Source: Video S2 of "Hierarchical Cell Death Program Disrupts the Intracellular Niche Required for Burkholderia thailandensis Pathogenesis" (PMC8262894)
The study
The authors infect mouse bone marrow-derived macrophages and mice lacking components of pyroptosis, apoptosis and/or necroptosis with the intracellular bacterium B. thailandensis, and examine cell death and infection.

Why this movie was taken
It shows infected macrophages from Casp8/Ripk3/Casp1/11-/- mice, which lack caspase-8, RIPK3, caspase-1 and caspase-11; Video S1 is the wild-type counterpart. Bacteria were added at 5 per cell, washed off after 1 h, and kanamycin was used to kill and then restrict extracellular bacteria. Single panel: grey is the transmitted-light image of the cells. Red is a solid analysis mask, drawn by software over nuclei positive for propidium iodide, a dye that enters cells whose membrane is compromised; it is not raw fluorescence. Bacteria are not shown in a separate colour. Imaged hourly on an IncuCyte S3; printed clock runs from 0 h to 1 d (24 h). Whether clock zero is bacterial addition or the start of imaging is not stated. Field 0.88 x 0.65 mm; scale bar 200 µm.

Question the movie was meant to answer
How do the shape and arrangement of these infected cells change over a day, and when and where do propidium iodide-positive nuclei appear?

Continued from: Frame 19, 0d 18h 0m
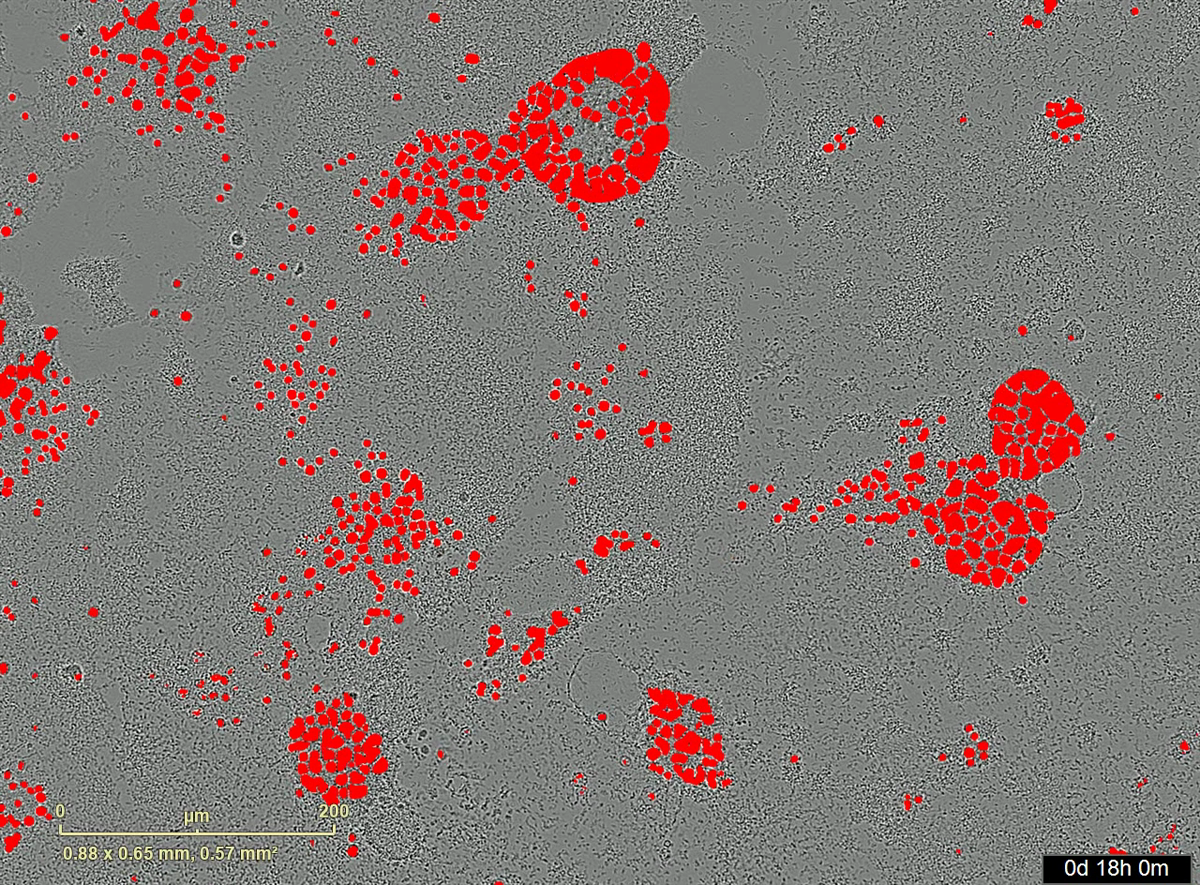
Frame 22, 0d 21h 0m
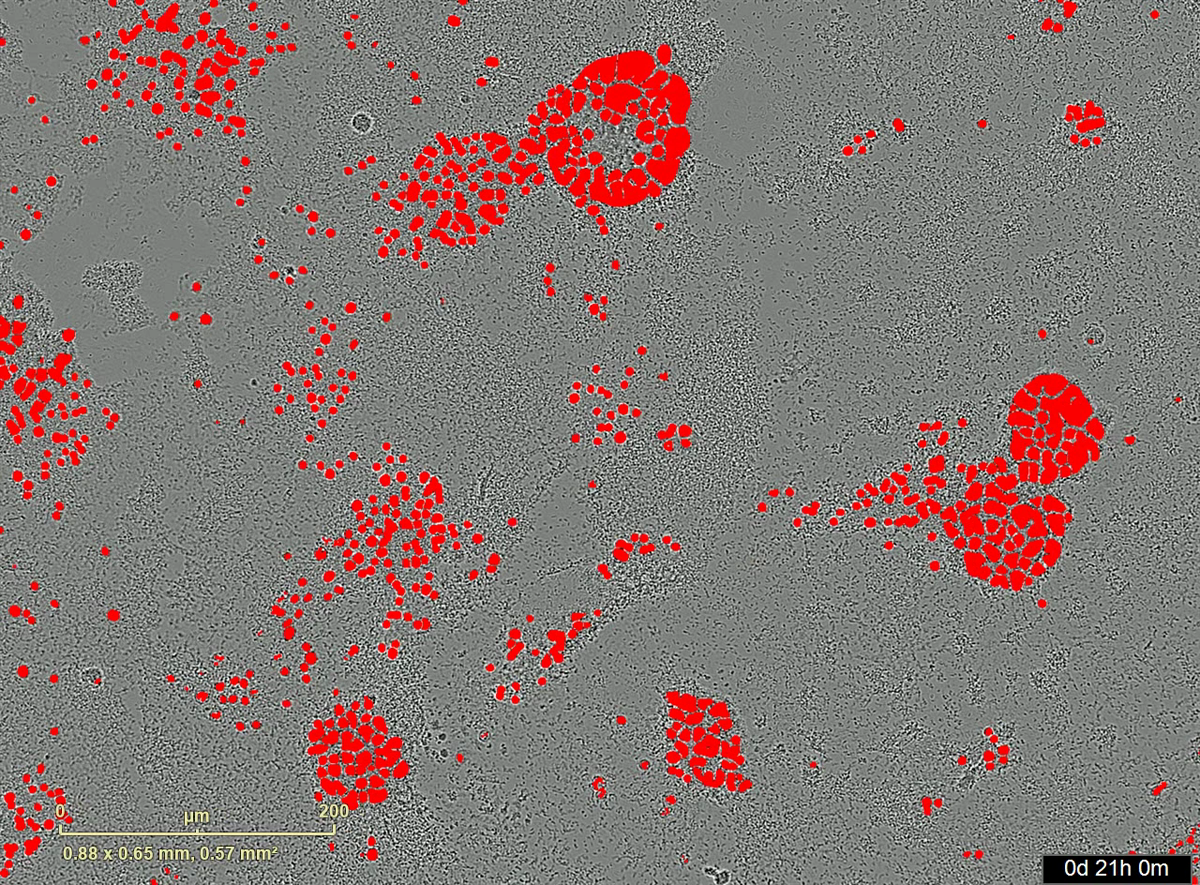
The fused macrophages are now mostly inert remains. Apart from a shift shared by the whole field, the propidium iodide-positive nuclei keep the same positions relative to one another, and no further syncytium becomes permeable. Three hours without contraction strengthens the 18 h reading that actomyosin pulling ended with membrane failure. The marked nuclei persist, so their DNA still binds the dye; with almost no intact macrophages left in view, no cell is likely to be clearing them.

The main change is in the membrane balloons. The round outline beside the right-hand pair is no longer evident by 19 h, and the one beside the lower mass is lost by 20 h, with speckled material now lying where it was clear. This supports short-lived, swollen membrane that burst or deflated, though fading contrast could hide a remnant. The clearing beside the top mass stays mostly smooth, so its nature remains uncertain.

The bacteria-like carpet barely advances into the large left-hand clearing that opened at 17 h. The carpet may largely be bacteria held in the remains of the fused cytoplasm, so it stays where the lysed sheet stopped; kanamycin reaching exposed bacteria, or spent nutrients, could also limit growth.

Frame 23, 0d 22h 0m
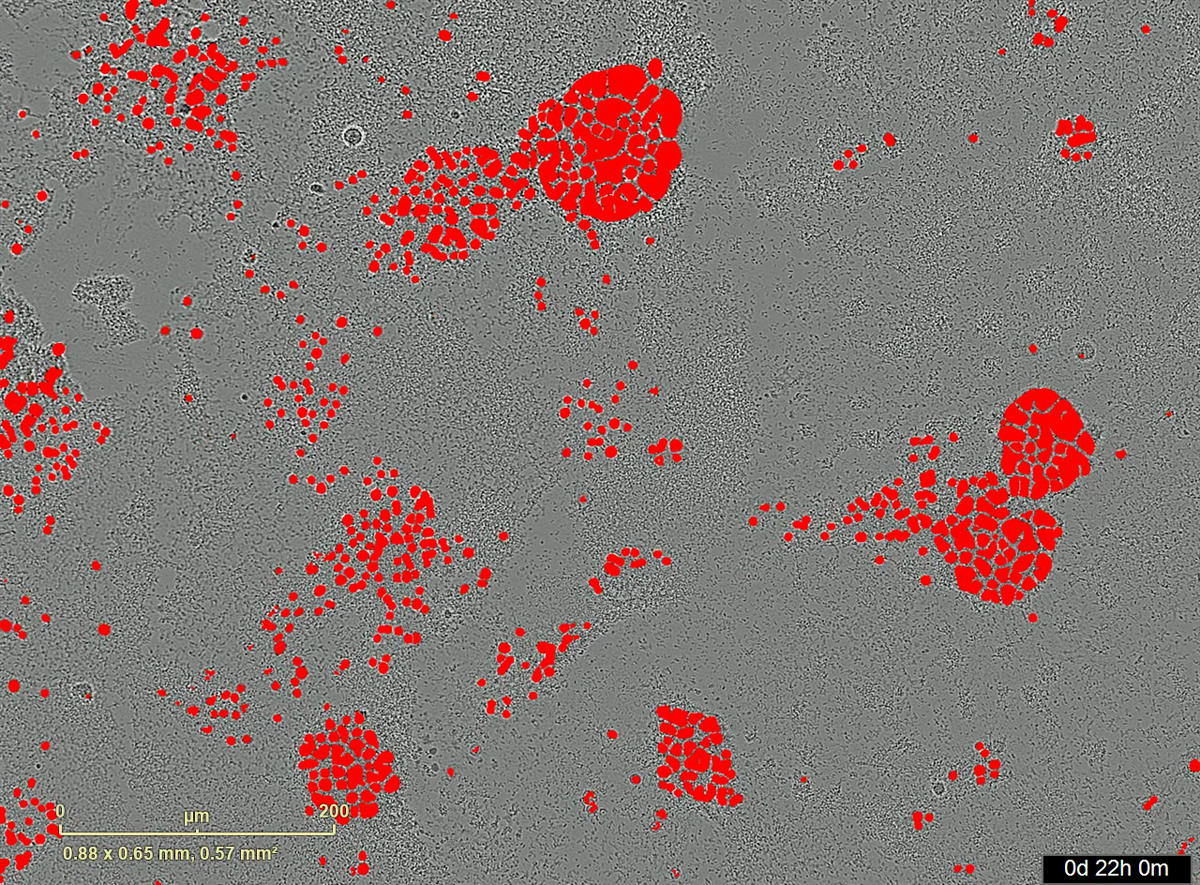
The syncytia remain inert: apart from a shift shared by the whole field, dead nuclei keep their relative positions, and no new giant cell becomes permeable. The one difference is in the mask over the top mass, where a central area about 40 µm wide that lacked marked nuclei at 21 h is now covered with propidium iodide-positive profiles.

This is probably a change in detection rather than a fresh rupture. The mass keeps its outline, and nuclei around this core were already exposed to dye, so in one shared cytoplasm the central ones should have been too. Marked nuclei have also run together into larger blocks, and the whole image is softer at this hour, as expected when focus shifts in thick, crowded material. A late-opening sealed pocket or slow dye entry is less likely. The mask can therefore miss nuclei deep in thick masses.

The clearing beside this mass stays mostly smooth, and the bacteria-like carpet still hardly enters the left-hand clearing, fitting little net bacterial spread.

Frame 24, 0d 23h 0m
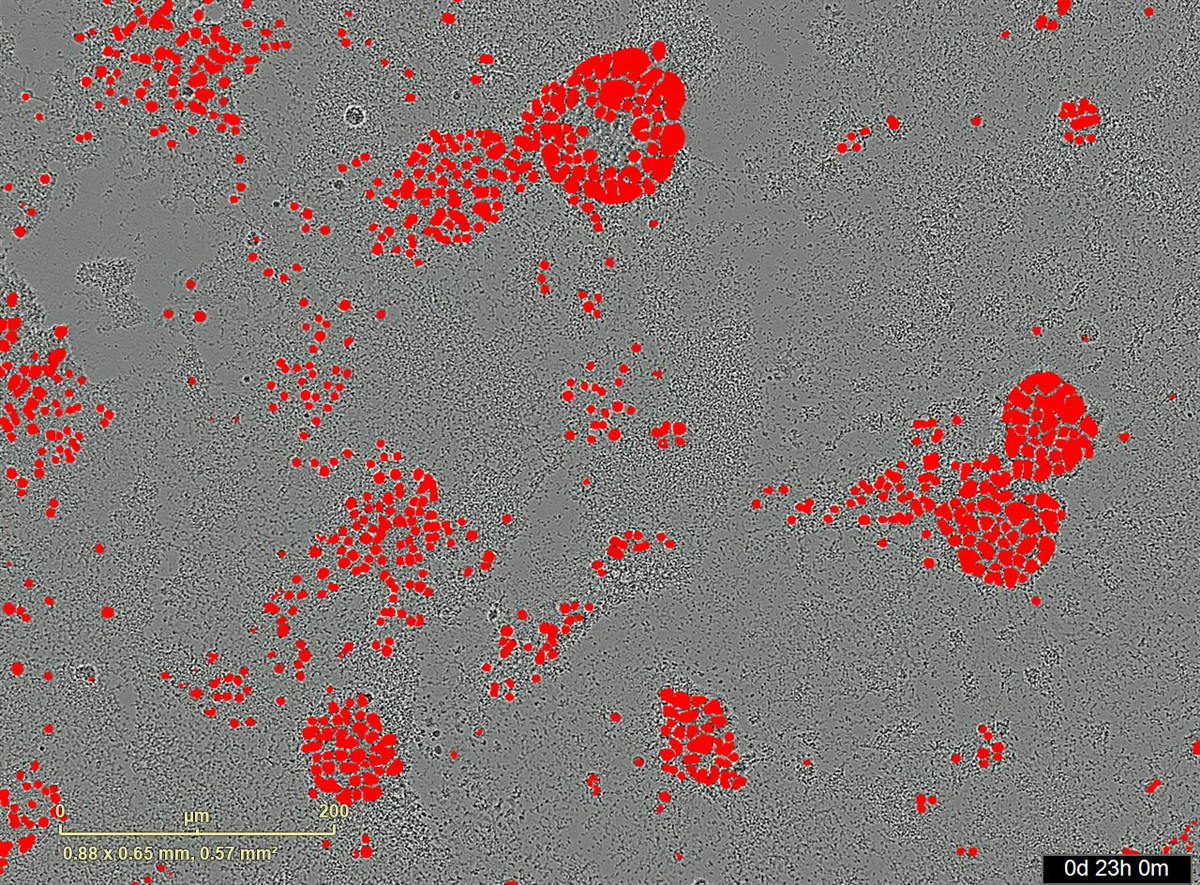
The dead syncytia do not visibly change over this hour. Apart from a shift shared by the whole field, individual propidium iodide-positive nuclei keep their places relative to their neighbours, even in loose groups outside the masses. Nothing is pulling on the remains or clearing them, and no further giant cell becomes permeable.

The core of the top mass has lost its mask again, exposing granular material in an area about 40 µm wide, while the surrounding nuclei stay marked. A ruptured syncytium would not reseal and shed its dye within an hour, so the 22 h filling was almost certainly a detection change in thick material; slow dye entry or a late-opening pocket now looks very unlikely. The unmarked core therefore cannot be taken as living cytoplasm.

The left-hand clearing remains largely free of the bacteria-like carpet, again suggesting little net bacterial spread, though slow growth within the carpet could go unseen.

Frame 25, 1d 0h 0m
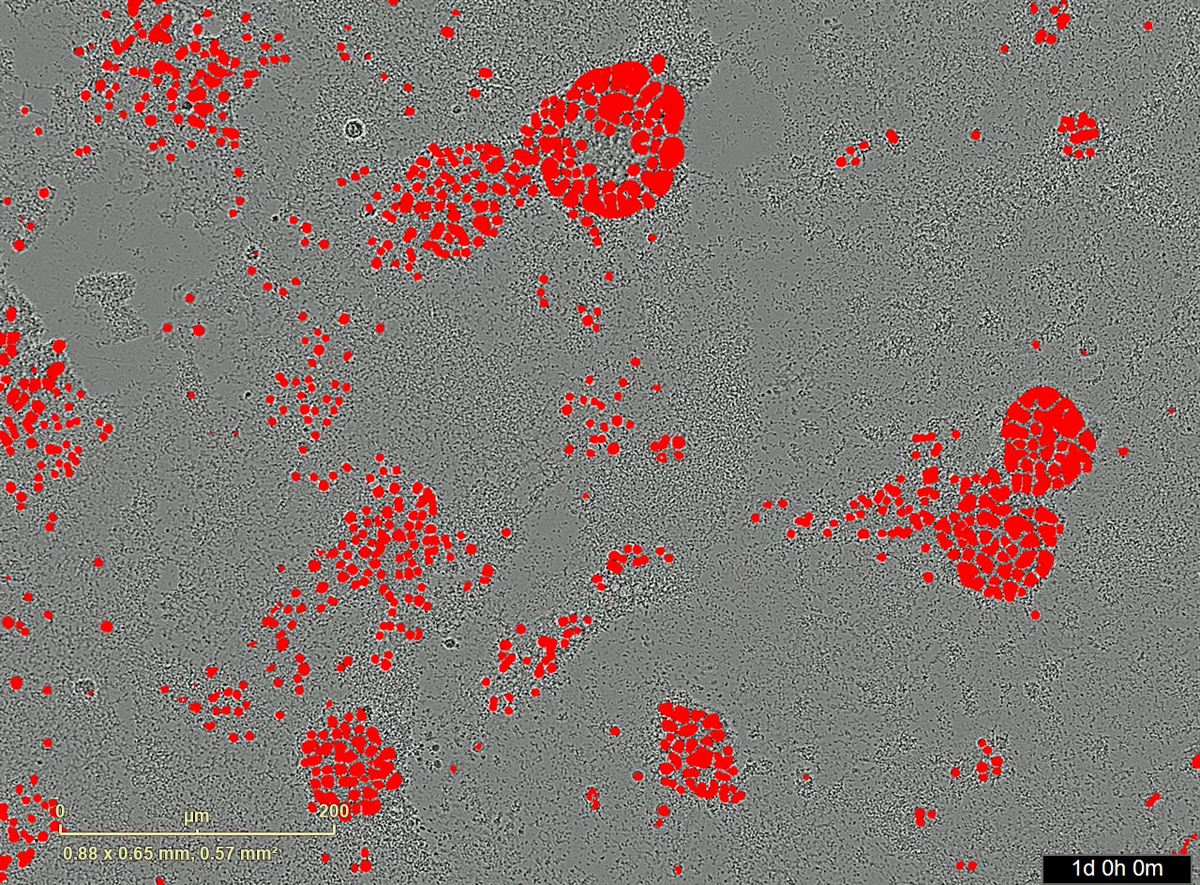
The dead syncytia are unchanged over the last hour. Apart from a shift shared by the whole field, propidium iodide-positive nuclei keep their places in the masses and in the loose trails between them, and no new giant cell becomes permeable. The core of the top mass stays unmarked, which supports reading its brief filling at 22 h as a detection change. The bacteria-like carpet still stops at the edge of the left-hand clearing, and the speckled island inside keeps its outline, so bacterial spread there has probably stalled.

Over the day, loss of caspase-8, RIPK3, caspase-1 and caspase-11 did not make these macrophages survive. They apparently fused for hours with little detected membrane rupture, contracted, then lysed between 15 and 18 h, mostly in the hour before 17 h. The final lytic route remains unknown; caspase-9 acting through caspase-3 and gasdermin E, or mechanical and bacterial damage, are guesses. The wild-type counterpart also forms a flat, probably fused patch by 7 h, but its nuclei take up dye within an hour, its main dead zone stops at roughly 400 by 310 µm within the field by 14-15 h, and most cells are still separate at 24 h. Together the missing proteins therefore seem to limit how far infection and fusion spread, by early lysis, rather than whether fusion starts; which of them matters cannot be told.

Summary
Macrophages normally expel or destroy cytosolic bacteria by killing themselves. These cells lack caspase-1/11, caspase-8 and RIPK3, so pyroptosis, extrinsic apoptosis and necroptosis are largely closed. At 0 h they form a layer of separate cells with about three dozen propidium iodide-positive nuclei, probably background death. A flat granular patch is doubtful at 3 h, distinct from 4 h, about 80 µm wide at 6 h and roughly 250 µm by 9 h. Several foci merge to cover just over half the field by 12 h and consume nearly all separate cells by 15 h. This fits *B. thailandensis* fusing its host with neighbours, known from other work to need its type VI secretion system (PMC7082077), and so spreading out of kanamycin's reach. The fused cytoplasm contracts into nucleus-packed masses at 14-16 h, and cleared ground opens at 16-17 h. Giant cells lose membrane integrity between 15 and 18 h, mostly between 16 and 17 h, and hundreds of nuclei become dye-positive. From 18 to 24 h the remains are inert. In the wild-type counterpart, a similar patch is dye-positive within an hour and spread stops, leaving most cells separate at 24 h. Blocking these pathways therefore did not save the macrophages: it delayed rupture and was followed by loss of the whole layer. The final lytic route is unknown.

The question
The movie answers this clearly for the sequence and partly for its cause. Separate macrophages (0 h) give way to expanding flat patches (4-9 h), a nearly continuous fused layer (12-15 h), then contracted masses (14-17 h). Propidium iodide-positive nuclei stay few and scattered until 15 h, then appear in crowded groups in the right-hand masses at 16 h, across most of the field at 17 h and at the left edge by 18 h. Early death may be somewhat undercounted, because marked nuclei fell to under thirty as patches spread, and the mask can miss nuclei in thick material; but the wild-type movie shows that the mask does report a lysed patch. Fusion is inferred, without a membrane or cytoplasmic marker. The comparison rests on one field per genotype, has no uninfected control, and cannot say which missing protein matters.

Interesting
1. Fusion seems to start at about the same time in both genotypes, but the wild-type patch takes up dye by 8 h and its main dead zone stops at roughly 400 by 310 µm within the field, whereas these syncytia stay unmarked until 16 h. Early lysis may remove the host cytoplasm bacteria need for fusing onward. Fairly sure of the timing, unsure which pathway acts. Test: fluorescent bacteria and a cytoplasm-mixing assay in single and combined knockouts.

2. Syncytia contract before rupture and stop once permeable: a dead nuclear pair was most likely carried about 150 µm by 15 h, whereas later nuclei hold their places to within a fraction of a micrometre. Rupture then spans about two hours, mostly between 16 and 17 h. Actomyosin tension may gather nuclei and help tear the membrane, and caspase-9 with gasdermin E could also act. Fairly sure of the contraction, speculative on tearing. Test: add blebbistatin at 13 h with minute-scale imaging of myosin and dye entry, and delete caspase-9 or gasdermin E.

3. The left-hand clearing opened between 16 and 17 h where bacteria-like threads had lain, and the carpet hardly re-enters it to 24 h. Many bacteria may have left with the retracting cytoplasm and stayed trapped in its remains; kanamycin or spent nutrients may also stop growth. Fairly sure the clearing opened suddenly, unsure why it stays empty. Test: fluorescent kanamycin-resistant bacteria, a cytoplasmic marker, and fresh medium.

